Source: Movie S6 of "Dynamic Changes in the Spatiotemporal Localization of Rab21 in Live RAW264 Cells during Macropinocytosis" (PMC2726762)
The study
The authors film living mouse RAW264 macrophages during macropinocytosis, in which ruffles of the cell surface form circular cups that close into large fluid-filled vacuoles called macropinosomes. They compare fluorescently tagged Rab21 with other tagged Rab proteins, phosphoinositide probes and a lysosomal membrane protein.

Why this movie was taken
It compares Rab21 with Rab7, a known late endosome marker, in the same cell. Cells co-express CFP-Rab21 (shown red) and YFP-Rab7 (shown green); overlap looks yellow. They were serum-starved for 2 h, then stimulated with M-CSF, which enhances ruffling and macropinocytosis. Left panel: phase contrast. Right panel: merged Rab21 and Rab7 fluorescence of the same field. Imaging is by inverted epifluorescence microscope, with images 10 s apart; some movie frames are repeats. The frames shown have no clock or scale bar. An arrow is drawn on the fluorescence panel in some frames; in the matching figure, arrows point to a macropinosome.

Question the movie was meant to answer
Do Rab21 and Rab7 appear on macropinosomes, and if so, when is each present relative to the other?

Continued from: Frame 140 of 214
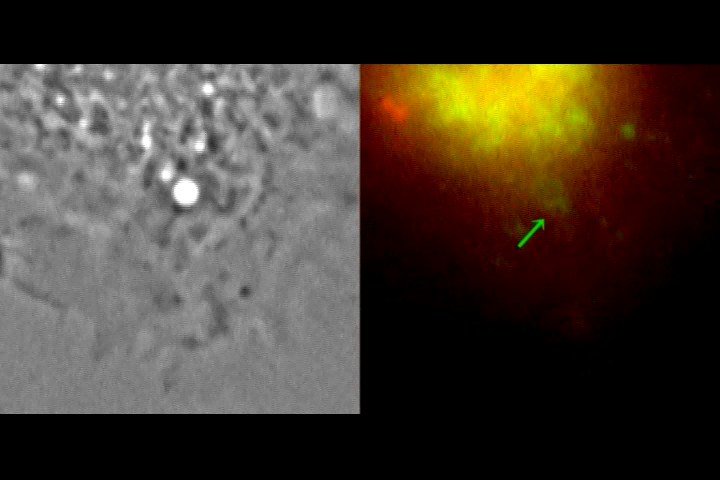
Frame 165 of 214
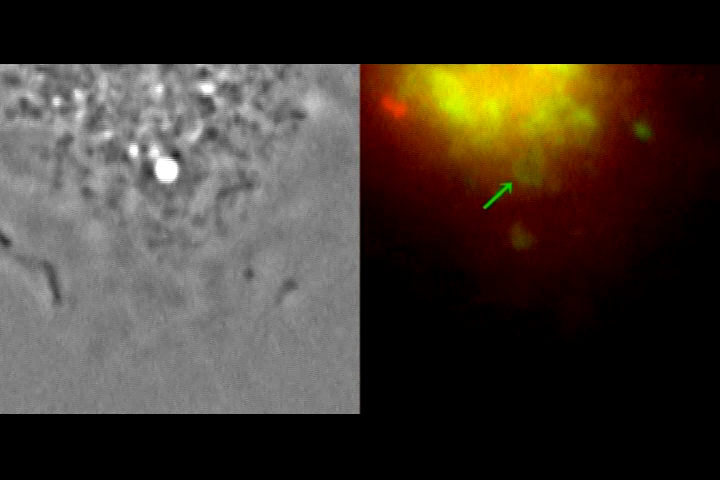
The macropinosome keeps moving inward, by about its own width, and makes close contact with the smaller phase-bright vacuole on its inward side. The gap closes and the two bright lumens briefly look continuous, like a figure of eight, then a constriction separates them again and the small one looks dimmer. This could be tethering or a transient "kiss-and-run" opening, as described for other endosomes, but bright phase halos can also merge across intact membranes. The macropinosome does not swell, so full fusion is not shown; its lumen is at most slightly smaller.

A faint Rab7-leaning rim is discernible again at the vacuole, so its earlier near-disappearance was probably due to blur rather than Rab7 loss. No matching Rab21 rim rises above the surrounding haze, although one of the early strength would, so the vacuole has kept Rab7 after losing most of its Rab21.

Behind the vacuole, faint Rab7-tinted fragments give way to a brighter cluster that stays put as the macropinosome leaves. It probably represents separate late endosomes gathering, or membrane the vacuole left behind.

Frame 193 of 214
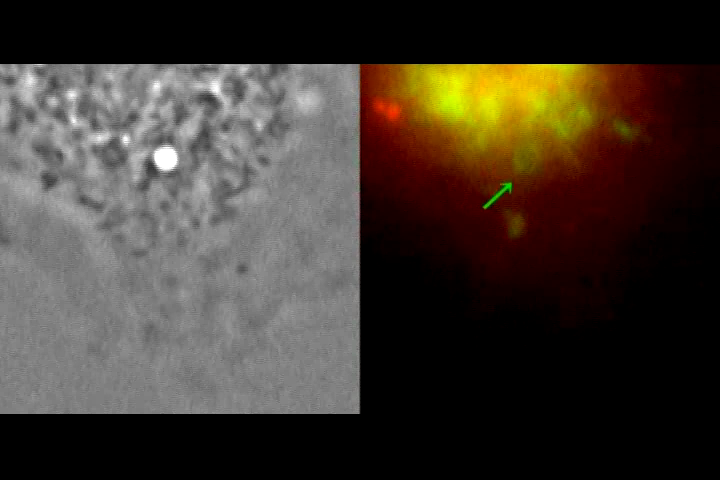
The macropinosome now clearly carries Rab7 at a stage when no distinct Rab21 rim can be seen. As it sharpens, a nearly complete Rab7-leaning ring encircles the lumen for several exposures before blurring again, strengthening the case for Rab7 on the vacuole itself. Rab21 shows only as diffuse haze, although the Rab21-rich spots near the cell centre remain bright. This makes it more likely that Rab21 leaves while Rab7 persists, but some Rab21 could still be hidden in the haze.

Inward transport has slowed to about half a vacuole width. The trailing Rab7-tinted cluster shifts by a similar amount, so drift or retraction of this cell region may account for much of the step.

The small phase-bright vacuole fades, reappears as a separate lumen against the macropinosome, then disappears. Its return argues against earlier full fusion; its final loss could be fusion or defocus, since the macropinosome does not swell. A second, larger Rab7-bearing ring appears briefly nearer the cell centre, probably a more mature compartment.

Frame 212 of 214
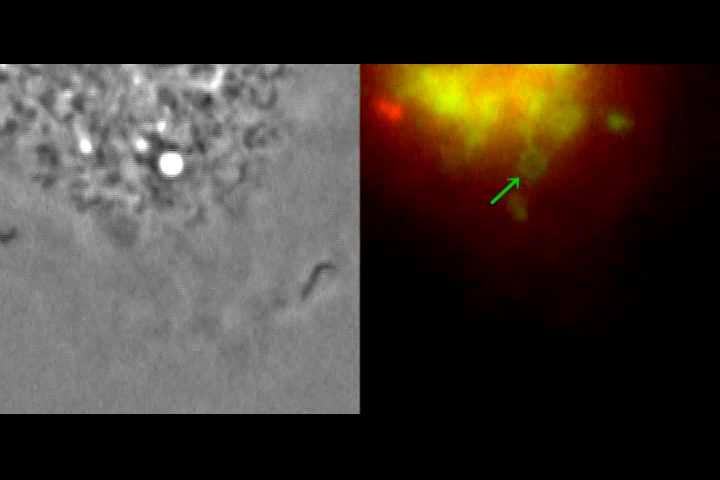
The macropinosome has paused near the cell centre and keeps its Rab7 coat. It moves only a fraction of its width, slightly back toward the margin, so fast inward transport is over for now. After midway its rim sharpens into a nearly complete Rab7-leaning ring, held over the last exposures. Lamellar detail sharpens too, so better focus may explain the gain.

Rab21 forms no distinct rim even in this clearer view, while the Rab21-rich spots remain bright. This strengthens the sequence of early Rab21, a mixed stage, then Rab7 outlasting it. Some Rab21 could still hide in the haze, so complete loss is unproven.

The trailing Rab7-tinted cluster closes on the vacuole until they nearly touch, perhaps for membrane exchange, though no fusion is visible. A small phase-bright vacuole also lies close on the inward side. If it is the earlier neighbour, that one went out of focus rather than fusing. The lumen is not measurably smaller.

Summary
Macrophages drink by curling actin-driven ruffles into cups that seal as macropinosomes, whose membrane then exchanges Rab proteins as it matures. Each exposure is held for about five movie frames, so the film holds only 43 exposures. At the stated 10 s each they span about 7 min; times below count from the vacuole's first appearance and run longer if exposures were left out. A jump before frame 5 hides how the vacuole formed.

One ruffle had become a circular structure by frame 5 and was probably sealed by frame 10 (10 s). A thin Rab21 rim was clear by frame 20 (30 s), with Rab7 on one side only. Rab7 rose from about frame 55 (1.7 min), first in shifting patches, and was high all round by frame 80 (2.5 min). Rab21 on the rim then fell: to half by frame 85 (under 3 min) and about a quarter by frame 120 (4 min). The vacuole first moved with the retracting margin, then from frame 85 moved several of its own widths inward, faster than the margin retreated and probably by motor transport. It paused near the cell centre by frame 212 (7 min) with Rab7 still on it.

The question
The movie largely answers this for one macropinosome. Both Rabs appear on it. Rab21 coats the whole rim first (frames 20–65), while Rab7 is confined mainly to the inward side. They overlap as Rab7 rises and Rab21 falls (about 55–105). Rab7 then remains with little or no Rab21 (110 onward). The Rab21 fall is not explained by haze, focus or bleaching: it starts while the surrounding haze is steady, Rab7 on the same rim stays visible, and Rab21-rich spots elsewhere stay bright. A small residue cannot be excluded. Rab7's start is less certain, because traces are present by frame 10 and the display cuts faint Rab7 to black. The on-screen title and arrows state the same order, but are the authors' interpretation. More macropinosomes and raw separate channels would settle the timing.

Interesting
1. The macropinosome shrinks as it matures. Its lumen loses about a third of its diameter between frames 25 and 212, and so more than half its volume. A clear part of this happens early (45–60), while it is still at the margin and before Rab21 falls. I am fairly confident, though focus affects the amount. In other macrophages, shrinkage needs sodium and chloride exit through TPC and ASOR channels and helps membrane bud off (PMC9203271). Fluid-phase dye with z-stacks, alongside channel inhibitors, could test whether this drives the Rab change.

2. Rab7 gain accompanies repeated contact with mobile Rab7-bearing clusters (frames 35–110). They may deliver Rab7 membrane by brief fusion, or Rab7 may load from cytosol while they merely pass. In Dictyostelium, early macropinosomes gain Rab7 by fusing with Rab7-marked ones (PMC8980073), but no fusion was resolved here. Photobleaching the rim or photoactivating Rab7 on a cluster, with confocal imaging, would distinguish these.

3. Rab21-rich, Rab7-poor spots persist near the cell centre throughout. They may be a recycling or early endosomal compartment that keeps Rab21 while the macropinosome loses it. Their distinct composition is fairly certain; their identity is a guess. Co-labelling with EEA1, Rab11 or transferrin would identify them.

